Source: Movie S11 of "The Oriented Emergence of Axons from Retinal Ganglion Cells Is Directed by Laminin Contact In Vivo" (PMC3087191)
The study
The authors film retinal ganglion cells (RGCs) in zebrafish embryos and in culture, and test whether the extracellular matrix protein Laminin 1 (Lam1) has any role in where the axon emerges from the cell.

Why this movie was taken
It compares beads with two coatings in sibling embryos, filmed in the same time-lapse session. Left panel: bead coated with BSA (control). Right panel: bead coated with Lam1. Beads were implanted in the retina at about 24 hours post-fertilization, and filming followed 5-10 h of recovery. The embryos are ath5:GAP-GFP transgenics, in which a membrane GFP labels RGCs (green). From the text they are also injected with lamα1 morpholino to remove endogenous Lam1, though this movie's caption does not say so. Beads also show in the green channel as bright round discs (probably 6 µm); the labelled one is marked B. In the first frame, white lines mark the apical (top) and basal (bottom) sides. Confocal time-lapse, 115 frames; clock in hr:min:s.ms, 0 to about 18 h 50 min, roughly 10 min per frame. No scale bar.

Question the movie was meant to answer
How do RGCs and the beads behave over time with each coating, and do the two panels differ?

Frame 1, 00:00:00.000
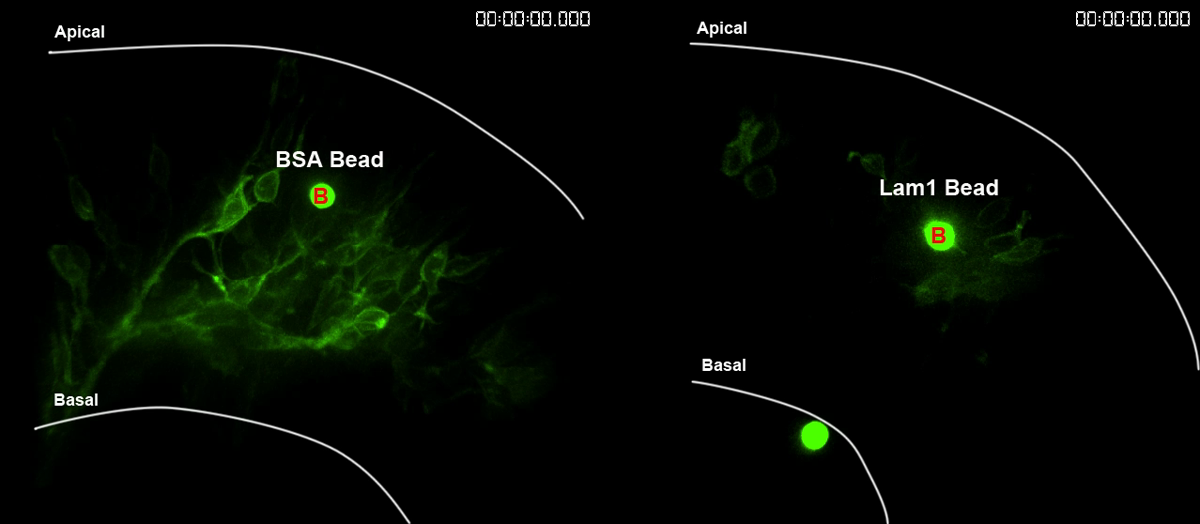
Retinal ganglion cells (RGCs) are the retina's output neurons. In other work on zebrafish, they are born near the apical surface, switch on ath5, and move their somata basally while attached to both surfaces. The axon then emerges basally, next to the Laminin-rich inner basement membrane, and grows toward the optic nerve head. Removing endogenous Lam1, as was probably done here, takes away that basal cue, so a Lam1 bead inside the neuroepithelium tests whether local contact alone can position the axon. The BSA bead controls for the implant itself.

The two retinas start in different states. In the BSA retina, many RGCs already express membrane GFP; elongated and rounded somata lie at several depths, and long processes converge into a bundle, probably axons, running basally. The bead sits apical to most of this network, near one rounded soma, with no clear process on it. In the Lam1 retina only a few somata are labelled, mostly apical or beside the bead, with faint membrane below it and perhaps a short process at its edge, though bead glare obscures contact. A second bead lies beyond the basal border, outside the retina. Since labelling differs already, later differences in cell number cannot simply be credited to the coating.

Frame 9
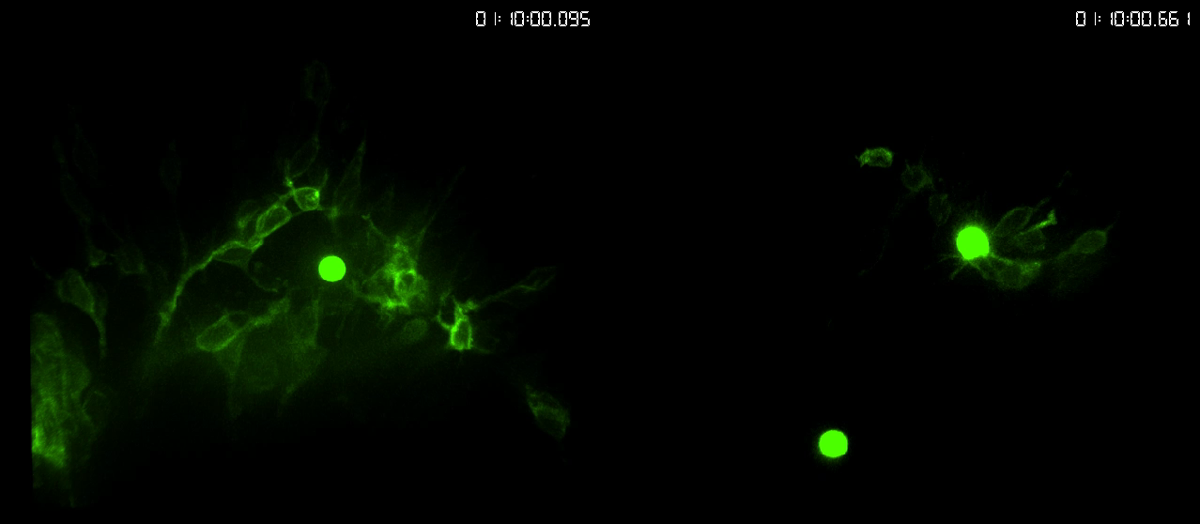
In the Lam1 retina, RGCs are now gathered against the bead and reaching it with membrane. Thin, short processes abut its surface, several somata sit on its side away from the basal bead, and one slightly farther soma sends a longer process back toward it. Integrin-mediated adhesion to Lam1 could stabilise such contacts, but these may be exploratory filopodia or neurites; no axon can be identified yet. This strengthens the earlier hint of a process at the bead's edge.

In the BSA retina, the bead shifts basally past the rounded soma, mostly between 30 and 40 min, and ends in a largely unlabelled pocket. No process clearly attaches to it. The neighbouring somata keep their long basally directed process, but neurites on their basal side break into small bright pieces at 40 to 60 min, probably local degeneration. RGCs on the far side form a brighter, tangled cluster. The basal bundle fades between 40 and 70 min as other cells come into view, so tissue drift through the focal plane is likelier than retraction there. The same may explain the loss of the apical Lam1-retina group.

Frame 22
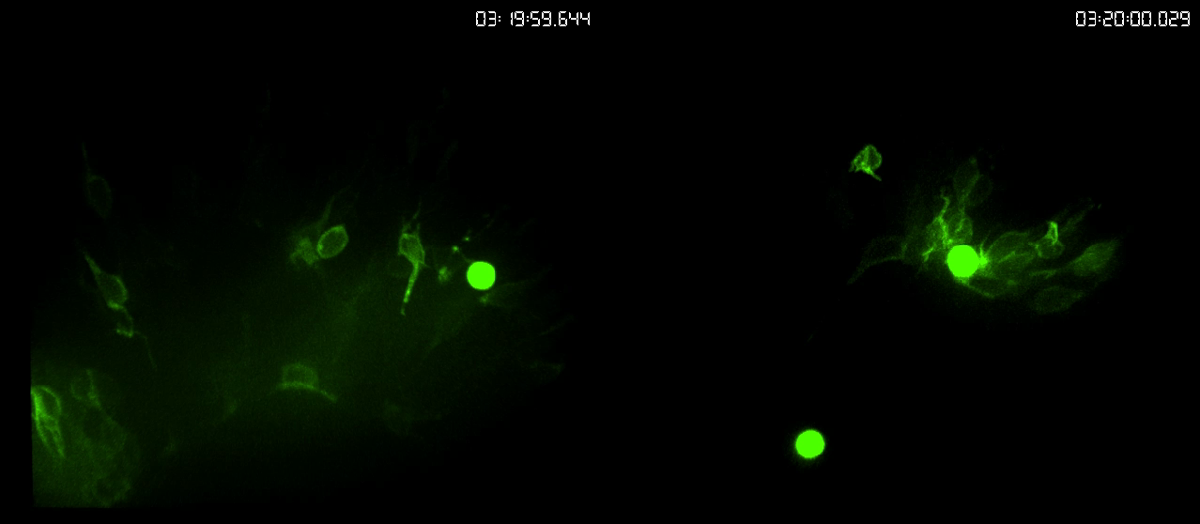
The RGCs around the Lam1 bead keep and enlarge their contact with it. From about 01:50 a bright membrane patch sits against the bead, and by 03:20 labelled membrane from several cells converges on it, densest on its apical side. Adhesion to Lam1, probably through integrins, would explain this persistence better than brief filopodial probing. More cells becoming labelled may also contribute, and glare still hides the exact origin of each process. One neighbour extends a process away from the bead, so not every neurite is captured.

The BSA bead makes no lasting attachment. It moves basally past a cluster of RGCs at 02:20, then about 20 µm back apically and sideways between 03:00 and 03:20, while the somata hardly move. Tissue drift therefore cannot carry it; an unlabelled motile cell is a guess. A rounded RGC there has a beaded apical process by 03:00, before the bead arrives, and is fragments by 03:20, so cell death is likelier than a focal shift. A nearby RGC keeps a basal process that does not turn to the bead. Another RGC, far from the bead, extends a long basal process by 02:40 and pulls most of it back by 03:00, so its outgrowth is not stable.

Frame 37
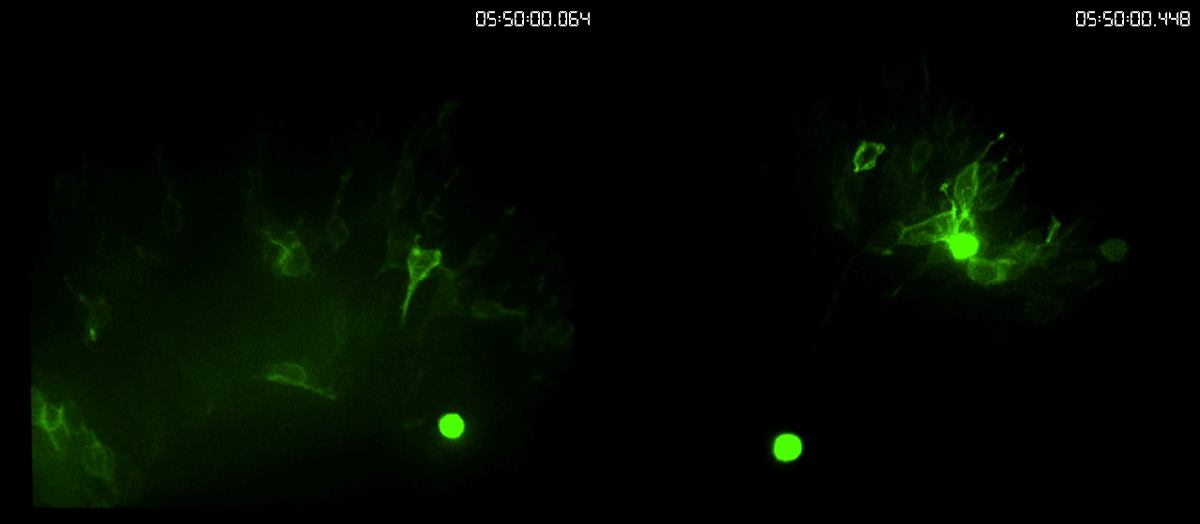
The RGCs on the Lam1 bead hold their attachment and now send processes basally. Several somata apical to the bead and beside it keep bright membrane on its surface. Around 05:10 to 05:30 two processes leave this group together, with swollen, growth-cone-like tips. By 05:50 one long, thin process runs basally from the far end of an elongated RGC whose near end lies against the bead. A second, finer one tapers from membrane on the bead's basal flank from 05:40. These are probably young axons, and the second is the better candidate for outgrowth at Lam1 contact, though glare hides its soma.

The BSA bead leaves its neighbours again, dropping basally between 03:50 and 04:10 and then drifting toward the basal border. The nearby RGC puts out a side process toward it at 03:50, which stops a few micrometres short and outlasts the bead's departure. That cell becomes multipolar, then alternates between a long basal process (05:00), a shorter one with side branches (05:30) and a single basal process (05:50). Such switching suggests unsettled neurite choice. A more basal RGC keeps its process along the basal side, so basal outgrowth is still possible here.

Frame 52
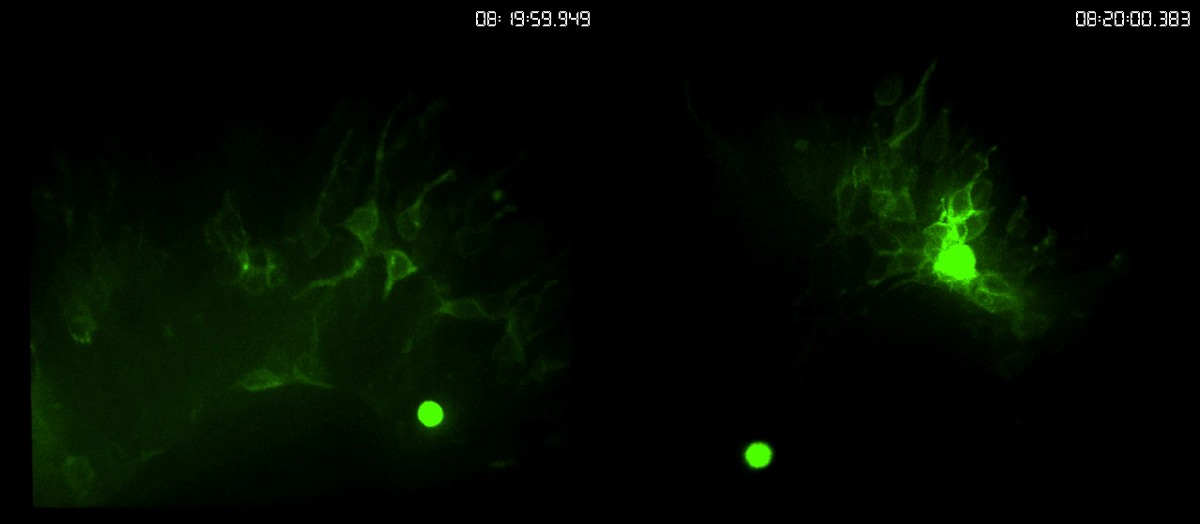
The RGCs around the Lam1 bead consolidate into a larger, denser cluster still held on its surface. By 08:20 bright membrane from several somata meets the bead, most heavily apically, while more labelled RGCs appear nearby, probably through ongoing ath5 expression as well as focal drift. Two basal processes persist. The longer leaves the far end of RGCs beside the bead and carries a bright swelling along its shaft, which sits farther back from the tip after 07:10. The finer one can be followed in most frames from a broad base on the bead's basal flank, and joins the longer one at 07:00. Lasting hours, both look like axons rather than filopodia, and the finer supports outgrowth where membrane meets Lam1.

In the BSA retina, the multipolar RGC keeps remodelling: a short process at 06:20, a long basal one at 06:50, short side branches at 07:20 to 07:30, then a basal process again. An apical neighbour extends a long process basally and then sideways at 08:00. A basal RGC stays flattened along a curved inner border, probably facing the lens. The bead wanders near or beyond that border, basally until about 07:10 and then back, without pulling any visible process along.

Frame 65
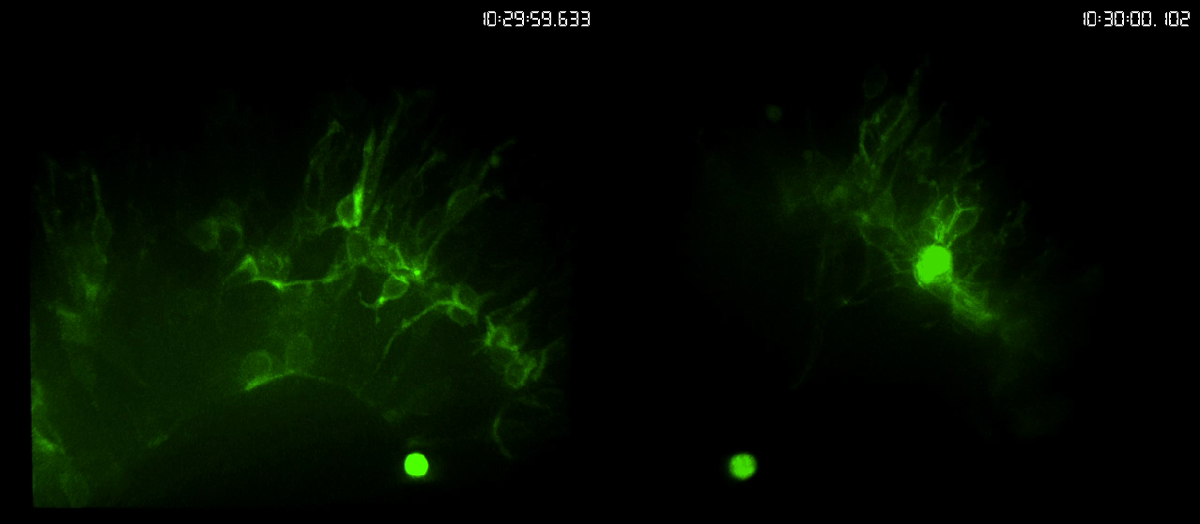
The RGCs in the BSA retina continue to polarise without the bead. A neighbour of the formerly multipolar cell sends a long basal process almost to the inner border, clear by 09:00 and with a swollen, growth-cone-like tip around 09:30. It is probably an axon, although part was already faintly visible earlier, so focus contributes to its appearance. It passes beside the bead without attaching, and its distal part fades or shortens by 10:30, while the bead drops basally after 10:10. Two rounded somata sit on the inner border above bright basal membrane, and the more apical RGCs become linked by lateral processes, perhaps dendrites.

The RGCs around the Lam1 bead keep their contact, with fine processes converging on it from several sides at 10:30. The apical membrane mass looks dimmer, but the basal bead dims too, so this need not mean detachment. At 08:40 to 09:10 the thicker basal process curves back to an RGC whose narrow end meets the bead. A finer, beaded process runs from the bead's basal flank and approaches or joins it by 09:10 and again around 10:20. Axon-like outgrowth therefore starts from cells touching Lam1, although which membrane at the bead belongs to which soma is still unclear.

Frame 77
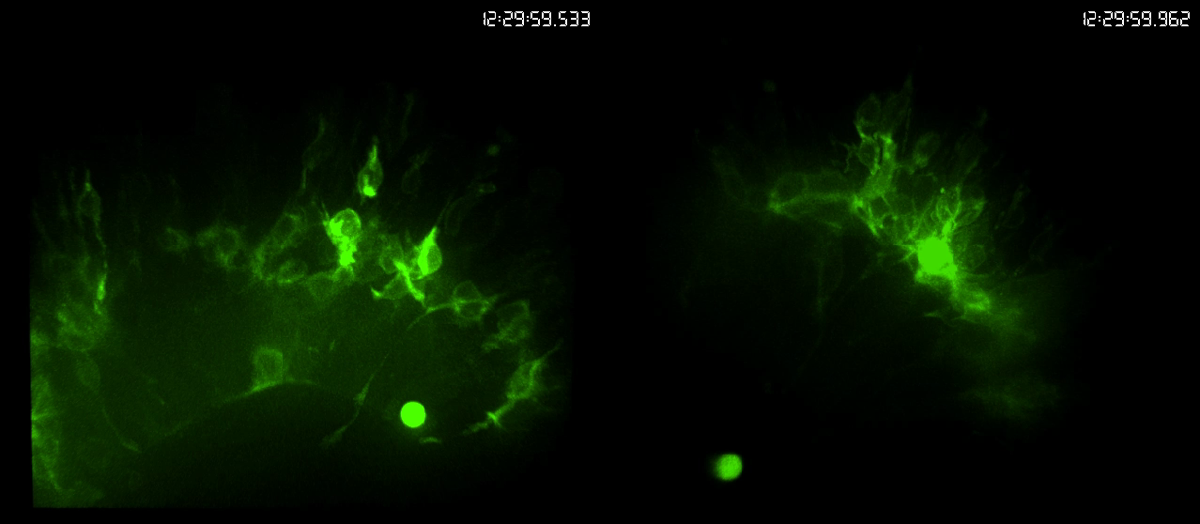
An RGC in the BSA retina now behaves like a neuron with a committed axon. Its long basal process is complete again from 10:40, so the earlier distal fading was probably mostly focal. Its tip lies next to the bead at 10:50, but when the bead shifts sideways by 11:10 the tip does not follow. The process stays and reaches the inner border with a swollen, growth-cone-like end and a thinning shaft, so brief proximity to BSA neither holds nor redirects it. Another RGC farther along the border carries a process with a bright tip from 11:40, spiky by 12:00. Two more apical RGCs brighten and thicken basally, probably from stronger GFP expression or membrane build-up.

The RGCs around the Lam1 bead stay attached, with dense membrane merging onto its surface by 12:30. A labelled band sharpens sideways from the apical group, away from the bead, perhaps neurites or somata entering focus. The basal process persists throughout. From about 11:20 its shaft leads up to a faint spindle-shaped RGC lying away from the bead, while finer processes from the bead's flank merge with it at 11:40. So this shaft may belong to a cell without bead contact, with bead-side neurites running along it.

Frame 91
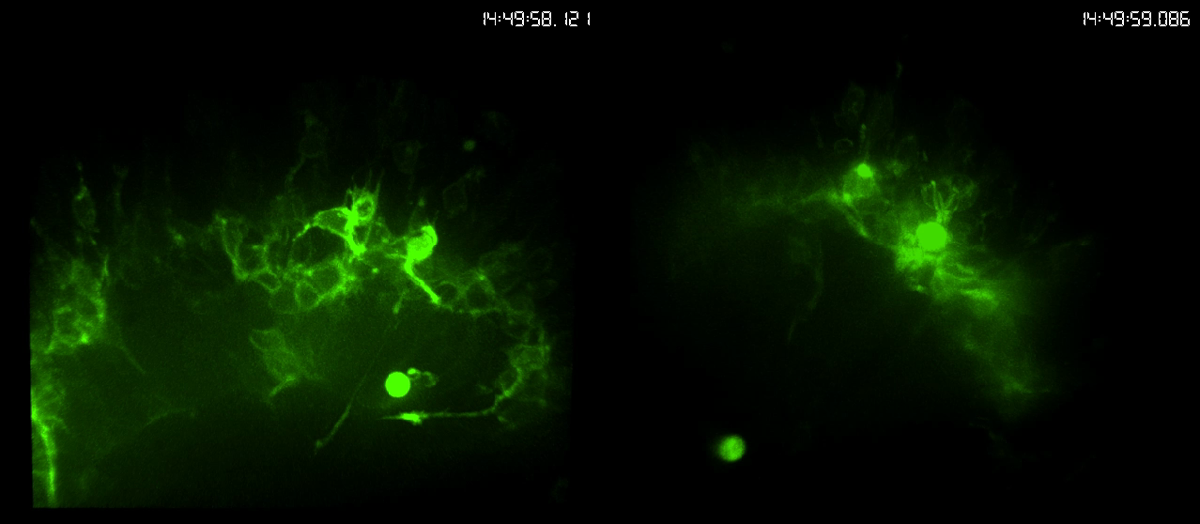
RGCs in the BSA retina keep growing axons around, rather than onto, the bead. The border RGC noted earlier extends its process about 15 µm along the inner border between 12:30 and 12:50. Its tip meets or lies under the bead at 12:40 and 13:00, yet does not follow when the bead moves off. The tip then gains little ground while the growth cone switches between slender (14:00) and compact, bright (14:30) forms, as in pausing and re-exploration. The first long axon still ends at the border, although the bead overlaps its shaft around 14:00. A bright, more apical RGC extends a thick basal process from 14:00 to 14:50, a new axon or a leading process. A lateral RGC breaks into round, membrane-bound bodies by 14:20 to 14:40, probably dying, and similar bodies lie beside the bead at 14:50. A phagocyte carrying both bead and debris would fit, but no such cell is labelled.

The Lam1 bead stays embedded among RGC membranes, with fine processes fanning apically from it at 14:50. By 13:20 the basal process clearly belongs to the spindle-shaped RGC away from the bead. Its end swells and splits, then the process bends and shortens by 14:50. Basal outgrowth here thus also occurs without visible bead contact.

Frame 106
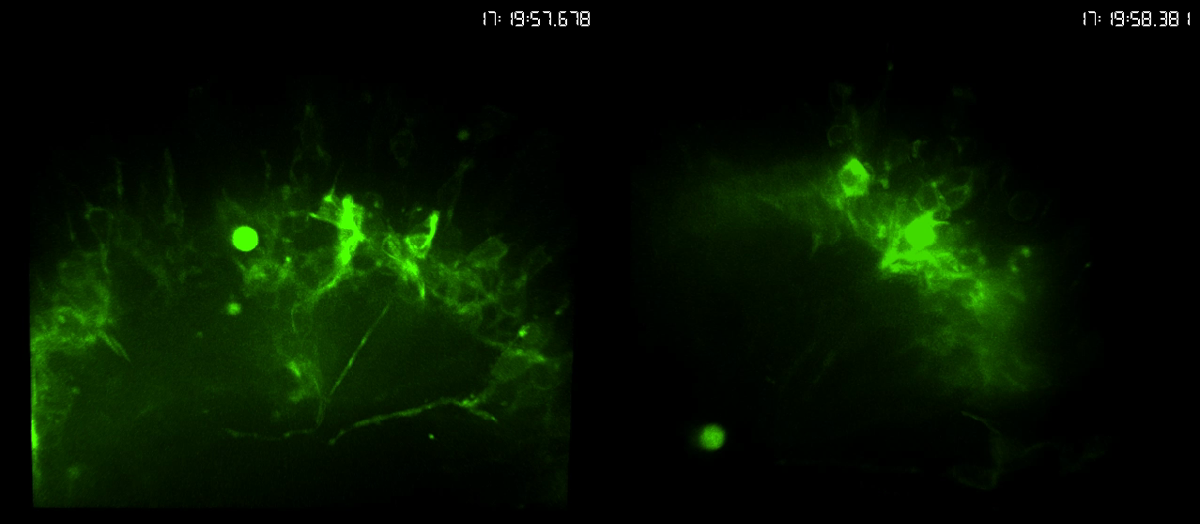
RGCs in the BSA retina now show axons steering along the inner border. The first long axon, which had stopped there, hooks by 15:30 and by 16:10 to 16:30 trails a thin extension along the border. The border RGC's axon also resumes advancing: its compact growth cone becomes slender by 17:00, and by 17:20 its tip nears the other axon's bend. Both head the same way, probably toward the optic nerve head, so basal guidance seems to remain even if Lam1 is depleted. Meanwhile the bead travels up beside the apical RGCs at 15:40 to 15:50, returns basally by 16:10 and is apical again at 17:20, moving up to about 30 µm in 10 min, with no process following it. The bright apical RGC's thick basal process shortens and thins, favouring a remodelling leading process, while its bright neighbour extends a tapering process basally.

The RGCs around the Lam1 bead keep it embedded, now with dense, spiky membrane on its basal side. The spindle-shaped RGC's basal process is lost by 16:20, through retraction or focus. By 17:20 two thin, parallel processes lie basal to the cluster and point back toward it. A rounded soma sharpens apically, and a thin process appears far basally; neither is visibly linked to the bead.

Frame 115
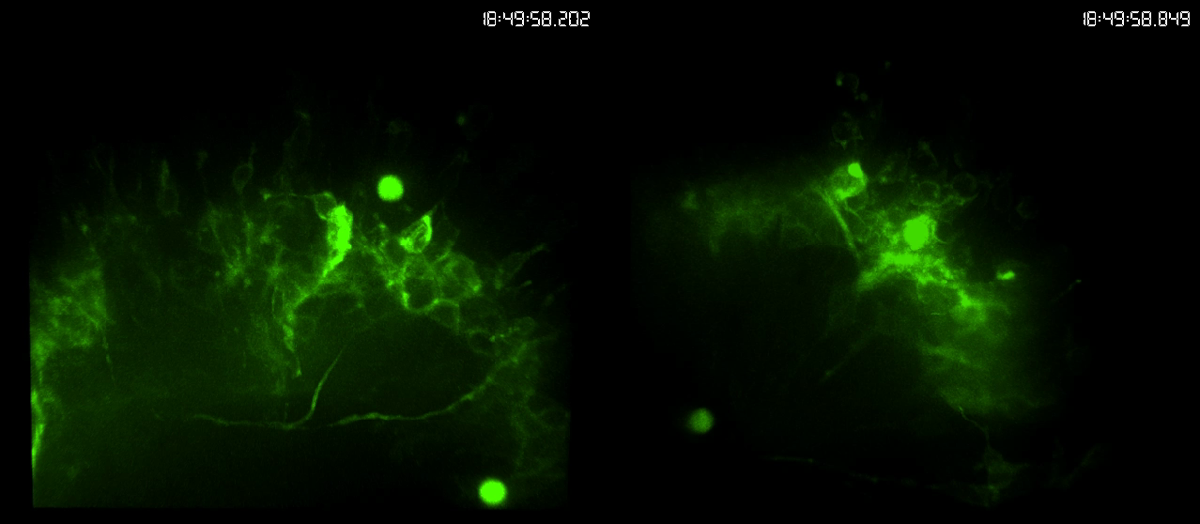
RGCs in the BSA retina are consolidating axons along the inner border, independently of the bead. The first axon's bend becomes a smooth, thick turn, and its extension reaches farther along the border by 18:50. The border RGC's axon loses its spiky base, becomes one continuous curve, and meets the first at 18:30 to 18:40, perhaps the start of fasciculation. Of the two bright apical RGCs, the one that had shortened its process stays without a long one. Its neighbour keeps extending, and fine strands below it nearly reach the border by 18:40, probably a new axon, although a faint cell in between could supply them. The bead crosses this neighbour at 18:20 and is apical to it by 18:40, with no process following. A second bead enters basally from 17:50, also unattached.

RGCs around the Lam1 bead hold it to the end, still with the densest membrane on its basal side. An apical soma sends a straight process into the group beside the bead, and the thin, parallel basal processes persist, fading before they reach the cluster. A separate cell far basally shows a long process along the border. Sustained contact separates the coatings clearly here. These late processes cannot be traced to bead contact, so Lam1 specifying the axon's origin remains an inference.

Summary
In other work on zebrafish, the first RGC neurite forms basally, beside the basal lamina, and becomes the axon (PMC1636330). Lam1 depletion, probable here, should leave a Lam1 bead as a local substitute cue.

RGCs around the Lam1 bead contacted it by 01:10, had converging membrane on it by 03:20, and kept contact to 18:50. Integrin-mediated adhesion probably explains this persistence. Axon-like processes ran basally from this group from about 05:10. Some left the far end of RGCs abutting the bead, and a finer one tapered from membrane on the bead's flank (05:40 to about 08:00, and again from 09:00). Another basal process, clear at 13:20, belonged to a spindle-shaped RGC away from the bead.

In the BSA retina, RGCs polarised without lasting bead contact. One cell switched between multipolar and basally directed forms (03:50 to 08:20). Others grew probable axons to the inner border (from 09:00), which turned and ran along it, meeting by 18:30. Some cells fragmented (03:20, 14:20). The bead moved repeatedly among nearly still cells. Only one bead was visible until 17:40; a second entered from 17:50.

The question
RGC contact differs clearly between coatings. RGC membrane stays on the Lam1 bead throughout, whereas RGCs near the BSA bead neither hold nor follow it: a side process stops short of it at 03:50, and axons pass it at 10:50, 12:40 to 13:00 and 14:00 without being captured. Bead movement differs too. Over the first 10 h, taking beads as 6 µm, the Lam1 bead moved at most about 4 µm between frames (median 1.5), and the BSA bead up to 22 µm (median 3.6).

Whether Lam1 positions axon emergence is only partly answered. Axon-like processes arise from RGCs on the Lam1 bead, one from membrane at its flank, which supports a local effect. However, glare hides the somata, some processes leave the side away from the bead, and one RGC without visible bead contact also grew basally. In another movie from this study (Movie S10), processes also run onto Lam1 bead clumps. The panels began with different labelling and bead surroundings, and each is one embryo.

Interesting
1. RGC axons in the BSA retina follow the inner border and head the same way (15:30 to 18:50). If Lam1 is depleted, other basement-membrane or secreted cues may still guide them. The paths are clear, but the cause is a guess. Confirm Lam1 loss by immunostaining, then perturb other laminins, Slits or netrin.

2. A BSA-retina RGC alternates between several short processes and one basal process, and another withdraws most of a long basal process within 20 min (02:40 to 03:00). Normal RGCs in the fish eye skip such a phase, whereas RGCs cut off from basal lamina go through a multipolar one (PMC1636330), so loss of the basal cue is a likely cause. I am moderately confident, given focal drift. Sparse labelling with an early axon marker such as Kif5c560-YFP, with and without Lam1 depletion, would test this.

3. The BSA bead moves up to about 30 µm in 10 min while neighbouring somata hardly move, and cell fragments lie near it at 03:20 and 14:50. An unlabelled phagocyte may carry it. Microglial precursors are in the zebrafish vitreous space at 26 to 30 h and enter the neural retina after 42 h (PMC8651297). The movement is clear; the carrier is a guess. Filming a macrophage reporter with each bead coating would test whether Lam1-bound RGCs simply keep the bead from being removed.

